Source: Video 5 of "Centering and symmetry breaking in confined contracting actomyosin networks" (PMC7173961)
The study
The authors enclose cytoplasmic Xenopus egg extract in water-in-oil droplets as artificial cells. Actin networks form inside and contract continuously through myosin, gathering particles into an aggregate around the contraction center. They study what sets the position of this aggregate.

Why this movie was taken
It is one of the magnetic perturbation experiments. Superparamagnetic 1 µm beads in the extract become trapped in the aggregate. A magnetic needle placed to the side of the droplet, about 100-300 µm away, is held for roughly 40-120 s to pull on the aggregate and is then removed. The droplet is in a glass capillary, near its wall, and is not anchored; wall curvature causes some optical artifacts. Top: bright-field, where the aggregate is visible directly. Bottom: spinning-disk confocal of the same field, actin labelled with GFP-Lifeact (white); the aggregate is an exclusion zone in this signal. Single plane, 2 s between frames; printed clock 00:00 to 04:24 (min:s). Scale bar 40 µm. The times of needle placement and removal are not marked in the two frames seen.

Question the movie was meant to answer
How do the aggregate position and the actin network distribution behave during and after a magnetic pull?

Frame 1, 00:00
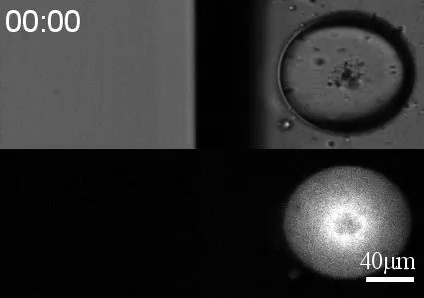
The droplet is a simplified cell: cytoplasmic egg extract enclosed by oil, with no membrane cortex or nucleus organizing it. In such extracts, actin filaments assemble throughout the volume, myosin contracts the network inward, and filaments disassemble so that their subunits return to the fluid and assemble again. This turnover lets contraction continue without the network collapsing once and for all. The inward flow carries particulate material, here including the magnetic beads, to the contraction center, where it packs into an aggregate.

At this moment the network looks like an undisturbed, centered contractile state. Lifeact signal rises from the droplet edge toward a dense actin shell around the aggregate, as expected if converging flow concentrates filaments faster than they disassemble, although one frame cannot show the flow. The aggregate, a loose cluster of dark particles about 25-30 µm across, coincides with the actin-poor core and sits close to the middle of a roughly 100 µm droplet. The shell is nearly symmetric, so no strong sideways bias is evident, and no needle is visible in the space beyond the capillary wall.

The pull will test whether this center is actively maintained: whether the network deforms or moves with the aggregate, and whether it recenters after release.

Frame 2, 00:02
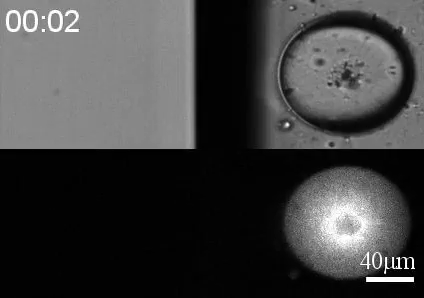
The contractile system holds its centered state over these 2 s. The aggregate keeps its place and particle arrangement, and the Lifeact-labelled shell still surrounds the actin-poor core without a clear lean to either side. The overall brightening in bright-field is a change in illumination, so it is not a response of the extract or a sign of the needle, which is still not visible.

This stillness does not mean the network is static. In similar extracts, contraction and actin turnover act over roughly a minute, so inward flow in this interval would probably carry material near the core by less than a micrometre, too little to see here. A steady density profile fits assembly, inward transport and disassembly being in balance, but two frames cannot separate that from a network that is simply not moving. The interval serves as a baseline for the pull.

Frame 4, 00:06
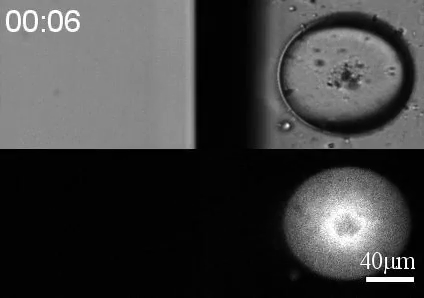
The contractile network is still holding its aggregate at the center, with no sign of a magnetic pull over these 4 s. The aggregate keeps its place within the droplet and its loose arrangement, and the Lifeact-labelled shell still encloses the actin-poor core without a lasting lean. Small changes in the shell's brightness are no larger than frame-to-frame noise, so they do not show actin assembling or being lost. No needle is visible beyond the capillary wall.

The larger particles away from the core also show no clear inward movement. In the study's squashed symmetric droplet, network about 25 µm from the center flows inward at roughly 0.1-0.2 µm/s, which would be only about half a micrometre in this time. Their stillness is therefore expected even if the network is contracting normally, and these particles may in any case lie near the droplet surface, outside its main flow. It is not evidence that contraction has stopped.

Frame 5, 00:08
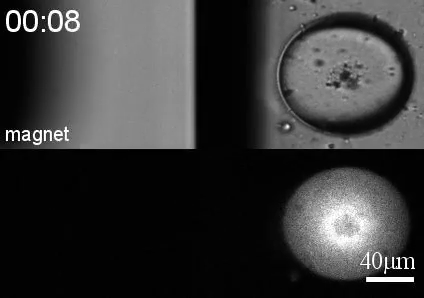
The magnetic pull is now beginning: the needle arrived between 00:06 and 00:08, and its shadow lies beyond the capillary wall, roughly 240 µm from the aggregate. The shadow is strongly blurred, so the needle is probably still above or below the plane of the droplet and its force not yet at full strength. The force acts on the trapped beads, so it reaches the actin network only through their mechanical connection to the aggregate and the surrounding material.

The contractile system has barely responded so far. The aggregate has moved about half a micrometre toward the magnet and the droplet about as much, so there is no clear displacement within the extract, and the particles remain together. The Lifeact-labelled shell still surrounds the actin-poor core without a clear lean.

Inertia is negligible at this scale, so any pulled object moves as soon as the force acts, at a speed set by force and drag. The small response fits a pull that is still weak or has lasted well under 2 s, and cannot by itself show how much the dense network resists.

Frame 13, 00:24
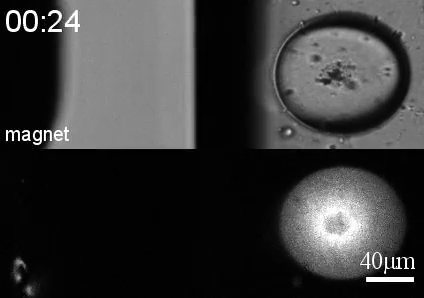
The magnetic force is now displacing the aggregate, and the contractile network is following it. The aggregate has moved about 9 µm toward the needle in 16 s as a gradual drift. The unanchored droplet has moved about 3 µm the same way while debris just outside it did not follow, so part of the force on the beads is probably passed through the extract to the whole droplet. That leaves a displacement within the extract of roughly 5-6 µm, or about 0.35 µm/s.

The aggregate has also stretched along the pull, from nearly round to about one and a half times as long as wide, as expected if its beads are drawn forward while the rest of the loose cluster and its surrounding network lag. The Lifeact-labelled shell still encloses the core and has shifted with it, so the dense network stays associated with the aggregate rather than letting it slide out. Because turnover in similar extracts takes about a minute, existing filaments are probably being carried along, although inward flow may also be reorienting toward the displaced aggregate. Particles farther out mostly follow the droplet's drift, so the pull seems concentrated near the core.

The needle was still being brought into position after 00:08, as its sharpening edge shows, so the slow start may reflect weak initial force rather than drag.

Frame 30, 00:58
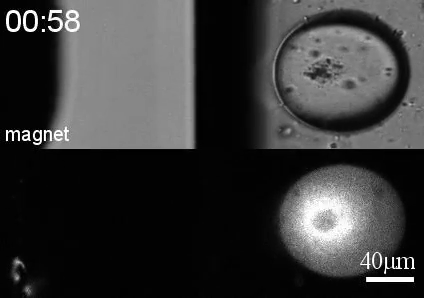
The magnetic pull keeps dragging the aggregate off center, and the contractile network stays organized around it. The aggregate drifts another 9-10 µm toward the needle in 34 s while the droplet adds only about 1 µm in that direction, leaving it roughly 12-15 µm from the droplet center. The dark particles keep a nearly even pace of about 0.28 µm/s within the extract, whereas the actin-poor core follows at about 0.23 µm/s and has slowed since 00:24. The particles now sit about 3 µm ahead of the core's middle, so the beads are probably being drawn into the leading part of the stretched aggregate, with some resistance from the network building behind them. Any centering force has not yet balanced the pull.

The Lifeact-labelled shell still surrounds the actin-poor core, but the overall network is now lopsided: the density falls off over a shorter distance on the needle side and over a longer one behind the core. Fine material up to about 30 µm behind the core moves along at the aggregate's own speed, so existing network is being dragged. The pull has now lasted close to the turnover time reported for similar extracts, so inflow and reassembly around the new center probably also contribute. A dark particle that sat beside the aggregate has been left behind, so not everything nearby is carried equally, although that particle may lie outside the focal plane.

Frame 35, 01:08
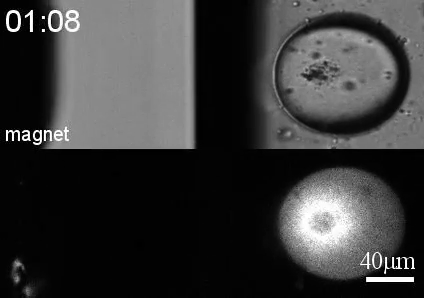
The magnet is still winning over any centering force, and the aggregate and its network move off center together. The aggregate drifts 2-3 µm more toward the needle in 10 s, reaching roughly 14-17 µm from the droplet center. The dark particles hold their pace at about 0.26 µm/s while the actin-poor core follows at a little under 0.2 µm/s, so the resistance felt by the core may be growing, but it is far from stopping the motion. The droplet and the debris outside it shift sideways to the pull together, so that motion is drift of the sample.

The actin-poor core follows, and Lifeact still marks a dense shell all around it, with no wake opening behind the aggregate. Filaments therefore probably keep contracting toward the displaced center while turnover replaces them, so the lopsided network is being sustained rather than torn.

By 01:08 the needle's edge has blurred and drawn back slightly, having held steady until 01:06. Withdrawal has probably begun, but the aggregate shows no return yet.

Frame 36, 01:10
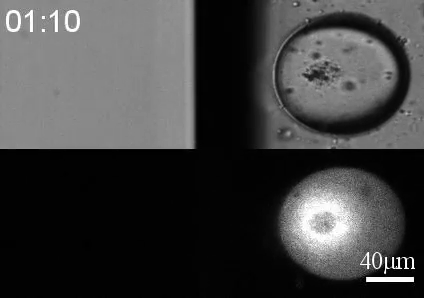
The magnetic pull has ended: the needle left between 01:08 and 01:10, after about a minute, so the aggregate's position now depends on the contractile network and the fluid around it. The aggregate slips back by about 0.6 µm within this single 2 s step, reversing an advance of about half a micrometre per step, and then lies roughly 14-16 µm off center. Its particles remain together in a cluster still stretched along the former pull, and Lifeact still marks a lopsided, dense shell around the actin-poor core.

The slip is about 4% of the distance pulled, so only a little of the displacement was held as fast elastic strain in the aggregate and its network. Filament turnover and flow during the pull probably relaxed the rest, leaving a network rebuilt around the displaced center, although slow viscous drag could still hide a larger recoil this early. Any further return over the next minutes would have to come from forces within the extract, such as asymmetric contraction and the flows it drives.

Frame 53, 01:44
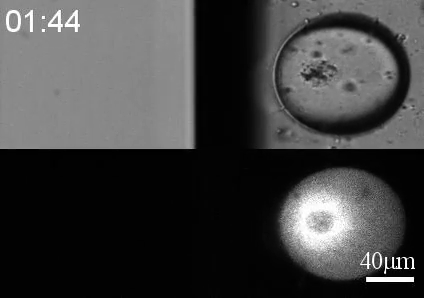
The network has not recentered in the 34 s since the needle left. After its small backward slip the aggregate nearly stands still for about 10 s, then creeps again toward the side where the needle was, gaining about 2 µm to lie roughly 18 µm off center while the droplet holds still. The later pace is about 0.08 µm/s, around a third of that during the pull, and a neighbouring particle toward the droplet center stays put, so the aggregate is moving within the extract.

The stretched aggregate has started to round up, which suggests that it is relaxing, or being packed by the contracting shell, now that its beads are no longer drawn forward. The actin-poor core moves with the aggregate, and Lifeact still marks a dense shell all around it, now closer to the near edge. The far edge stays dim, so the network persists in its lopsided form without the needle in view.

Recoil, pause and renewed outward motion are hard to explain as one passive relaxation. The creep could reflect unequal contraction in the displaced network, or residual pull from a needle still nearby but out of view. Any centering force is therefore slow, or is not yet winning.

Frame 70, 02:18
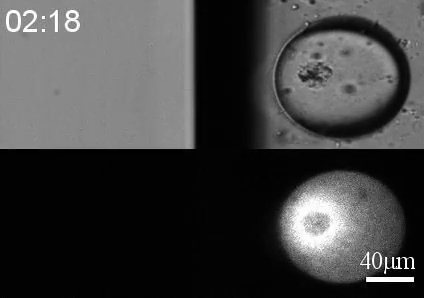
The extract is still not recentering. 70 s after the needle left, the aggregate continues to creep away from the droplet center, moving another 3 µm or so in 34 s and now sitting about 21 µm off center. At roughly 0.1 µm/s the creep has picked up from the slow start that followed release. The droplet drifts sideways to this motion, carrying its outlying particles along, so that drift does not explain the creep.

The time since release now exceeds the roughly one-minute turnover reported for similar extracts, so most filaments have probably been replaced. Yet Lifeact still marks a dense shell around the actin-poor core, reaching closer to the near edge, while the far edge stays dim. The lopsided network is therefore probably being rebuilt around its displaced center rather than surviving as a remnant of the pull.

Elastic recoil or simple viscous relaxation would not drive this outward motion, least of all motion that gathers pace. Contraction stronger on the near side, perhaps through network engaging the droplet boundary, could do so, though residual magnetic pull or a slow background flow remains possible.

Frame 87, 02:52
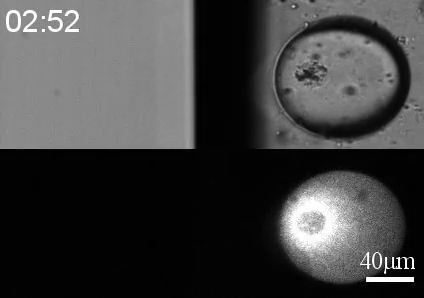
The contractile network is still carrying its aggregate outward, with no recentering 102 s after the needle left. The aggregate moves another 3 µm or so in 34 s, the same pace as in the preceding interval, reaching about 24 µm off center while the droplet holds still. The creep is therefore steady and not dying away. In the study's companion droplet, pulled about 30 µm from center, return toward the middle was already clear about a minute after release.

Lifeact still marks a dense shell around the actin-poor core, now bright almost to the near edge, with a long slope on the far side. Fine particles on that slope, about 15-40 µm behind the core, stream toward the aggregate at roughly 0.15-0.2 µm/s, faster than the aggregate itself moves. Inward flow thus continues and now converges on a moving, off-center point. A larger particle just beside the aggregate takes no part, so it probably lies at the surface or outside the network.

A decaying relaxation should slow, so sustained contraction biased toward the near side fits better. The pull may have tipped the network into a polar state, in which engagement with the boundary strengthens as the gap narrows. Weak residual magnetic force is not excluded.

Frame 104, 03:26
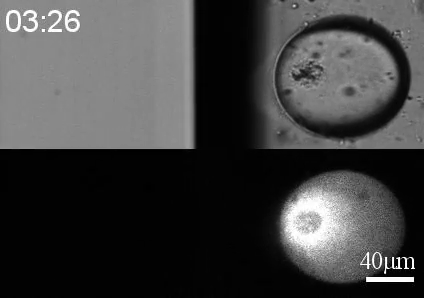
The contractile system keeps migrating toward its near edge, still with no recentering 136 s after the needle left. The aggregate moves about 3 µm in 34 s, roughly 0.09 µm/s, to about 27 µm off center while the droplet holds still. The larger neighbouring particles stay put, but fine particles behind the core keep streaming toward it at 0.15-0.2 µm/s, so the network is still contracting onto the migrating aggregate.

Lifeact still marks a dense shell around the actin-poor core, and in this plane the gap to the near edge has narrowed to about 11-13 µm. The far side keeps its long slope. With more than two reported turnover times elapsed, the network is probably renewing itself in this lopsided form.

Steady motion fits contraction biased toward the near boundary, perhaps with rising drag offsetting a stronger pull as the gap closes. A constant weak residual magnetic force would look similar. In other extract droplets, aggregates can settle at the edge in a polar state; here the aggregate has not yet reached it.

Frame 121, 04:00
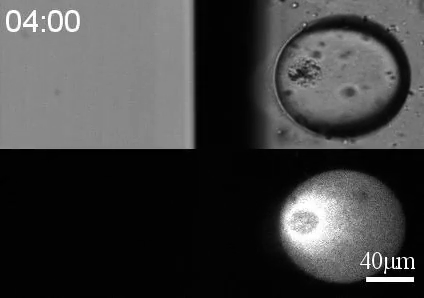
The contractile network keeps carrying its aggregate toward the droplet edge, and about 170 s after the needle left there is still no recentering. The aggregate moves another 3 µm or so in 34 s (about 0.09-0.1 µm/s) to roughly 30 µm off center, while the droplet and nearby larger particles stay essentially in place. It has now travelled nearly as far inside the extract since release as it did during the pull, so the magnet displaced the center but did not supply the whole movement, unless weak residual force persists.

The gap from actin-poor core to near edge has shrunk to about 7-8 µm, yet the pace has not clearly dropped. The near boundary therefore shows no net repulsion so far. Lifeact remains dense on both sides of the core, so filaments are probably still assembling in the narrowing gap, where contraction against or along the boundary could pull the aggregate in. In other extract droplets, actomyosin bridges pull clusters to the edge, and cutting them lets the cluster move back [PMC7295813]. Behind the core the Lifeact slope has lengthened: 40 µm back it is well brighter than before the pull. Fine particles there still stream toward the aggregate, so inflow from the far side runs in the same direction as the migration.

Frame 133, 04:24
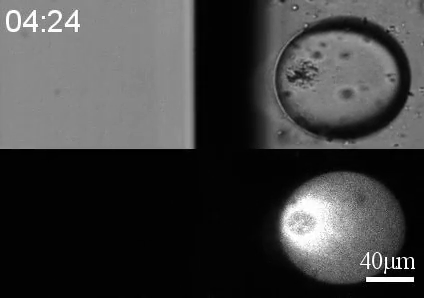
The contractile network continues carrying its aggregate toward the near edge, and the recording ends with no recentering about 194 s after the needle left. The aggregate advances roughly 2 µm in 24 s (about 0.08-0.1 µm/s), in line with the earlier pace, reaching about 32 µm off center. The droplet's slight drift is sideways to this motion and does not explain it.

The actin-poor core now lies only about 5-6 µm from the near edge, yet Lifeact still marks a dense shell around it, although near-saturated signal there could hide changes in density. The long slope behind it fits a network that has reorganized by turnover around an off-center contraction site, probably engaging the near boundary. In the study's polar droplets the aggregate touches the boundary and most dense actin lies on its inner side, a stage not reached here.

In this droplet, then, a one-minute pull was followed by lasting and growing displacement rather than recovery. The companion droplet recentered over several minutes after a larger displacement, so being moved this far does not by itself force a network to stay off center. A change to polar contraction is likely here, but weak residual magnetic force or very slow centering later cannot be excluded.

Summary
Xenopus extract in the droplet behaves as a self-renewing contractile network. In such extracts, myosin pulls actin inward while disassembly returns subunits for reassembly, and particles collect at the contraction center. From 00:00 to 00:06 this center sat near the droplet middle, with a nearly symmetric Lifeact shell around the actin-poor aggregate. The needle appeared at 00:08. Over the next minute the aggregate drifted toward it at about 0.2-0.35 µm/s within the extract and stretched along the pull, and the dense shell moved along. When the needle left by 01:10, the aggregate was about 14-17 µm off center. It recoiled by only about 0.6 µm, probably because turnover and flow had relaxed most elastic strain, and paused for about 10 s. It then crept farther the same way at a steady 0.08-0.1 µm/s and rounded up, reaching roughly 32 µm off center at 04:24, with its shell against the near edge. Fine particles on the far side kept streaming toward it. The network was probably rebuilt continuously around the displaced center, giving an increasingly polar state.

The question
The movie answers this partly. During the pull the answer is clear: aggregate and actin shell move off center together, and the density becomes lopsided (00:08 to 01:10). Afterwards, apart from a brief slight recoil, the aggregate does not recenter within about 194 s but continues toward the near edge, with actin still concentrated around it and a lengthening slope behind it (01:10, 02:52, 04:24). Any centering force therefore failed to restore the center here. The outcome is not universal: in the study's companion droplet, pulled about 30 µm for a similar time, the aggregate recoiled by about 1 µm, held for some tens of seconds and then returned to the middle over several minutes. The cause of the difference remains open. Asymmetric contraction engaging the boundary fits best; residual force from a needle just out of view is less likely, since the companion returned after the same procedure, but is not excluded. The recording also ends before the aggregate settles.

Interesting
1. The aggregate creeps outward at a nearly even pace after release, while the companion droplet recentered from a larger displacement. Distance pulled alone therefore does not decide the outcome. The droplet's own state, such as its connection to the boundary or its age, may set whether a push tips it into the polar state. In another droplet of this study symmetry breaks without a magnet, at about 0.04 µm/s. The motion is certain, the interpretation moderate. Test with repeated pulls on one droplet, the needle removed millimetres away, and myosin inhibited after release.

2. Lifeact stays dense in the gap between core and near edge as it narrows to several micrometres. Actin may assemble or attach at the interface and draw the aggregate in, as actomyosin bridges do in other extract droplets [PMC7295813]. I am moderately sure of the density, though near-saturation hides detail, and unsure of attachment. Test with unsaturated imaging, photobleaching or laser cutting in the gap, or changed interface chemistry.

3. A large particle left beside the aggregate by 01:10 is not gathered in by 04:24, although fine particles at similar distances stream toward the aggregate at 0.15-0.2 µm/s, faster than it moves. Inflow therefore persists on the far side, and the large particle probably lies at the surface or outside the network. I am fairly sure of the streaming, less so of the particle's depth in a single plane. Test with three-dimensional particle tracking and actin flow maps on both sides before and after the pull.

